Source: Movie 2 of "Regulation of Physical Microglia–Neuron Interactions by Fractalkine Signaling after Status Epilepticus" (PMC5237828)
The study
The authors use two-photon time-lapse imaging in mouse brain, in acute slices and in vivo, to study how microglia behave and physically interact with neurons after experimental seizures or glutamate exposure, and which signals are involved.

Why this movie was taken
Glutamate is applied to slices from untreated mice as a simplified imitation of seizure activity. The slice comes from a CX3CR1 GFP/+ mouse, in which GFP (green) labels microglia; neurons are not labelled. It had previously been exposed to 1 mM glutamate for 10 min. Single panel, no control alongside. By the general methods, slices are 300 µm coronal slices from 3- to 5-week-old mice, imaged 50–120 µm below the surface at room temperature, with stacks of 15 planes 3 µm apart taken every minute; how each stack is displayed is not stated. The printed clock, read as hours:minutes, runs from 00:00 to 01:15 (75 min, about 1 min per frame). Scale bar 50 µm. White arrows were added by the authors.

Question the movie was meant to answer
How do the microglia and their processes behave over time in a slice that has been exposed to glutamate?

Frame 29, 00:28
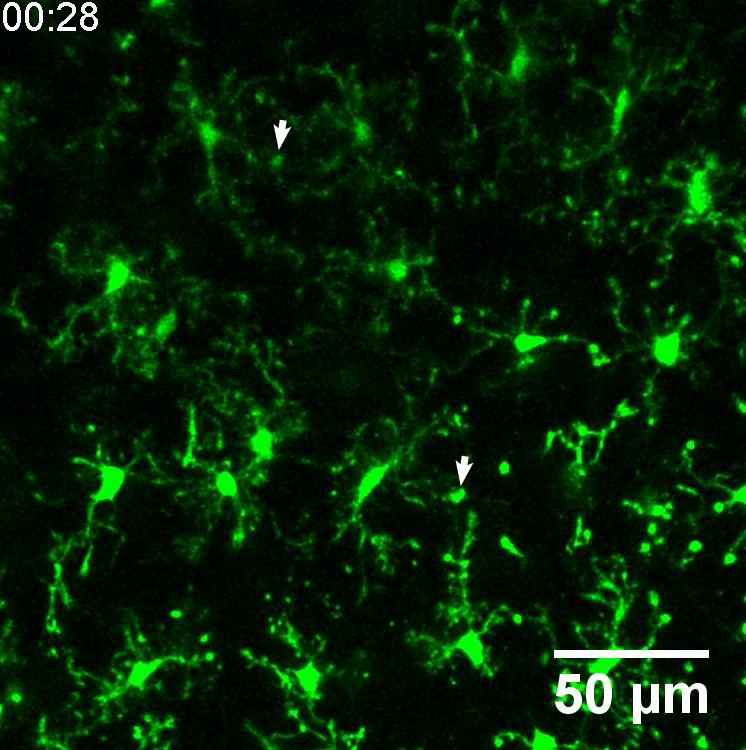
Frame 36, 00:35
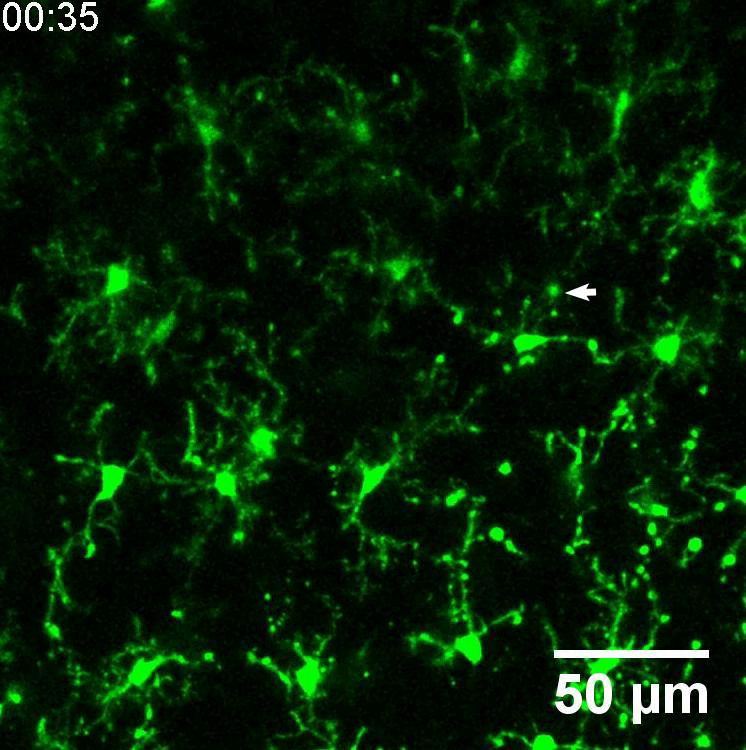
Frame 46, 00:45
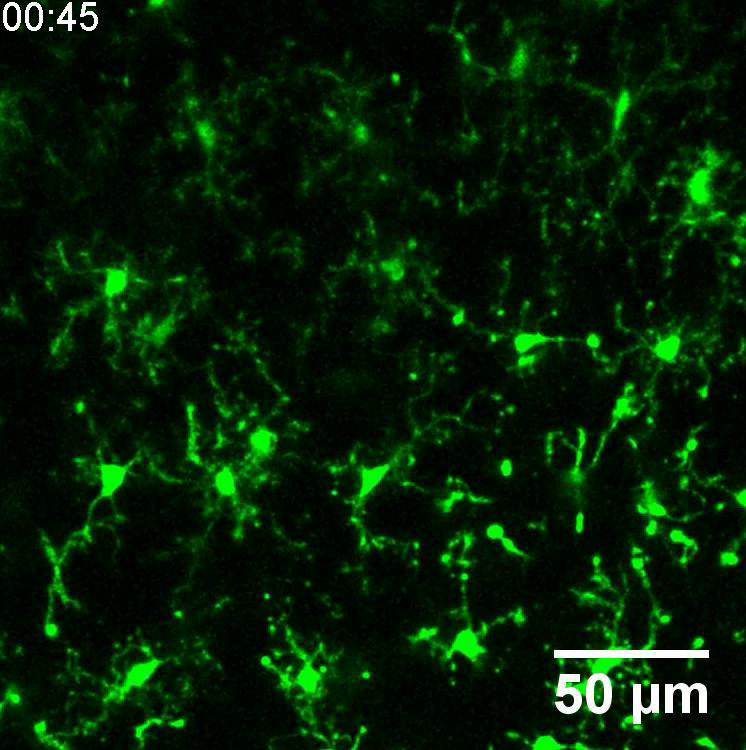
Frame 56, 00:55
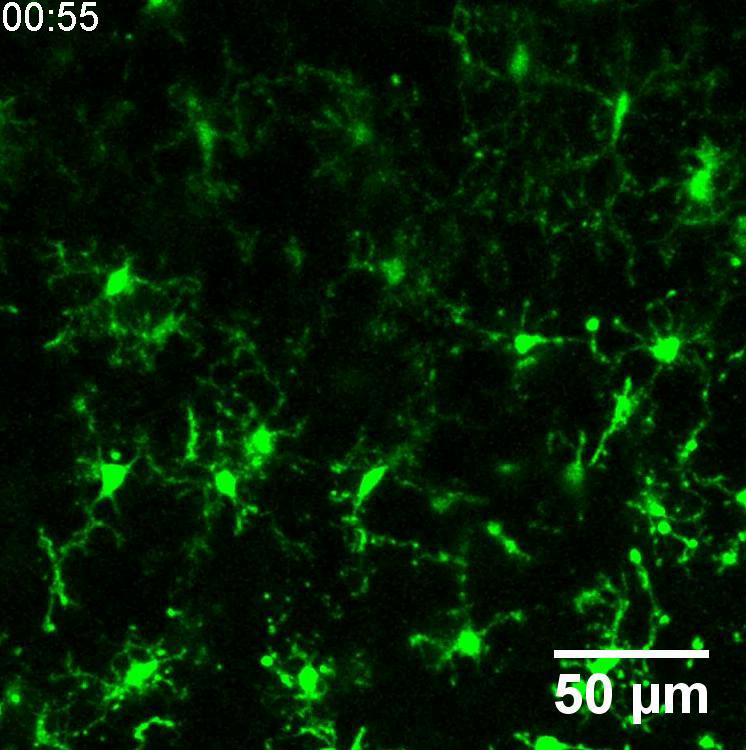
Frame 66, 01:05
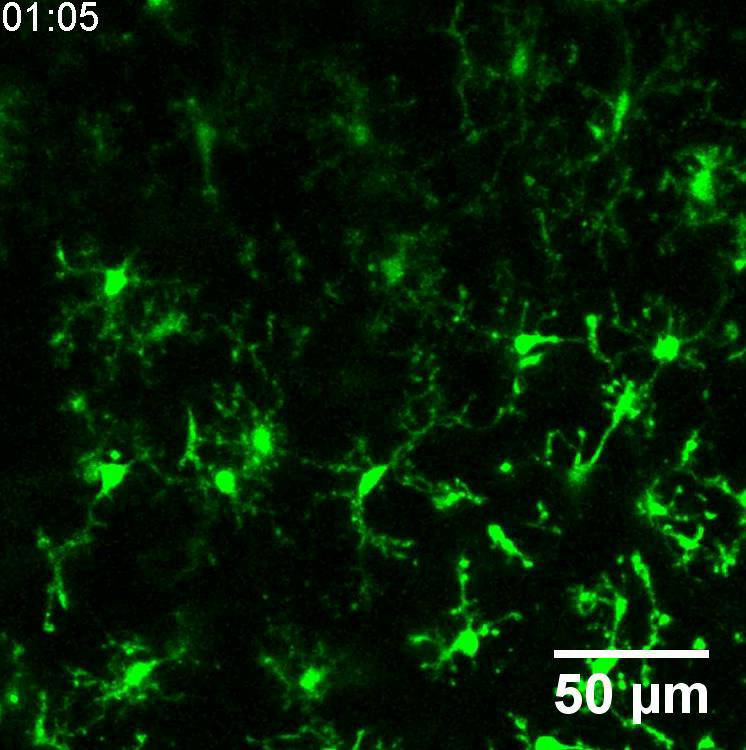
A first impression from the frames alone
A local wave of round bulbs after glutamate that later resolves into tailed and branched processes. Seen: rounded bulbs appear from about 00:21-00:23, are most numerous around 00:31-00:36, then elongate, grow tails or give way to twigs, leaving fewer by the end. The left-hand group shows no comparable rise in the same minutes. Inference: process tips may swell and stall reversibly, perhaps from local purine or adenosine signalling, ionic load or swelling, and then resume growth. The regional limit suggests a local tissue state, not just glutamate in the bath. Bulbs are usually read as injury or debris; recovery into branching endings argues otherwise for those that can be followed.

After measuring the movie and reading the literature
Microglial bulbs swell, then some branch, after glutamate
In one brain slice given glutamate, round 3–5 µm knobs multiplied among microglial branches on the right side of the view and later became fewer; of seven followed, three turned into branched endings and one shrank away, but movement in depth could explain part of this.

The original stacks, a neuronal label and any receptor test are missing, so what causes the bulbs is untested, and movement in depth remains open. This is one slice, one field.

The bulbs themselves are real. Compact round bodies in the lower right numbered about six before and during glutamate, averaged 18 at frames 31-40, and returned to about six by frames 71-75. An equally bright lower-left region had no rise. The upper right did rise, from under one to about eight, so two of five regions rose, both on the right; the first reader's area was too narrow. Upper left is too dim to judge. At a loose threshold the rise remains but most of the later fall does not.

Seven conspicuous bulbs, chosen by eye, were followed. Five widened in place. Three became branched: one grew a tail and twigs, one opened into a branched ending at frames 43-48, and one at the far right branched late. Two elongated, one shrank nearly to nothing, and one was lost. Several stayed wide to the end, so change of shape is better supported than loss of swelling.

Depth movement is the main threat. Two nearby somata hazed just before the wave, the main soma dimmed as bulbs declined, and a defocus at frame 56 briefly shrank two bulbs. Against it, lateral drift is negligible, regional sharpness is steady, and bulbs appeared singly and grew over many minutes.

The simplest biology is the response the paper studies. One of the seven bulbs lies at an author arrow, where fine processes condense into it. In movie 3 a bulb forms on a labelled dendrite and has gone eight minutes later. The other six are not arrowed, and some look like single swollen ends; a loop and a ring suggest cups around unlabelled material. Wrapping of swollen axons is known in overactive cortical slices. Adenosine, purine, ionic or tissue-state causes are inference.

The paper reports convergence events and plots their number, distance and timing, but not, in the parts read, a bulb wave or branching; Figs 1 and 4-9 were not opened. None of four other movies showed a wave, including glutamate-treated slices in movie 4, though none has the same time course. The likely closest precedents could not be opened. I rate it a new case of a known kind, of modest interest.

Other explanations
1. Depth movement brings vertical processes through the displayed plane (about 20% as main cause). For: two somata blur at frames 13-20 just before the wave; the main soma dims later as bulbs decline; defocus at frame 56 shrinks two bulbs temporarily; many bulbs show no stalk. Against: bulbs appear one by one over about 15 min and widen gradually while regional sharpness and registration hold, and three branch. The deciding test, the stacks, cannot be run.
2. Phagocytic cups or wrapping of swollen neuronal parts (about 15%; could overlap with the best explanation). For: a loop under B3 at frames 28-42 and a ring-shaped ending at frames 64-72; Kato 2016 saw axonal wrapping after overactivity. Against: no neuronal label here.
3. Injury beading or debris (about 5%). Against: three followed bulbs branch. The other bulbs were not followed, so it is not excluded for them.
4. Threshold or display effect: does not explain the rise, which is present at every threshold tried, but most of the late fall goes at the loose threshold.
5. Regional limit due to brightness: rejected for lower left, possible for upper left.

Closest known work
- PMC5237828 (source; passages and Figs 2-3 opened): same movie; convergence foci after glutamate. It does not, in the parts read, follow bulbs or later branching.
- PMC4916329 (Kato 2016; passages opened), the nearest other paper opened: in cortical slices, microglial processes move to and wrap overactive swollen axons about 6 min after the swelling. Same kind of rapid local gathering; differs in stimulus, and the passages read report no bulb-to-branch change.
- PMC8128155 (review on process convergence; opened, but only reference-list passages came back).
- PMC6802598 (Dissing-Olesen 2014; not openable): its title, from that list, is transient ATP-mediated process outgrowth on NMDA receptor activation. I recall bulbous tips in it; that is memory, not a test. Probably the true nearest precedent.
- PMC4323526 (Eyo 2015; not openable): process convergence and extracellular calcium, by title.
Left as possibly new: the change from bulb to branches (3 of 7) and the right-sided timing of the wave, in one slice.

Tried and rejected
Whole-frame registration returned zero shift because the clock and scale bar locked it; repeated on text-free crops. First seeds for B1 and B3 were misplaced and gave empty or wrong traces; re-placed and measured again. B2's early widths were rejected because the arrow overlaps it, and B7's late trace because it jumped to a neighbour. One batch script returned nothing and was rewritten. Detector densities in other movies per 10^4 µm2 at threshold 40: kainic acid 0.6-1.5, glutamate-treated heterozygote 1.3-2.6, knockout 1.3-1.7, IL-1β 0.3-1.2, no wave, against about 22 at the lower-right peak. The glutamate-treated heterozygote, the nearest condition, thus shows no comparable bulb abundance, which counts against generality; but gain, scale and time window differ, so these are not strict controls.

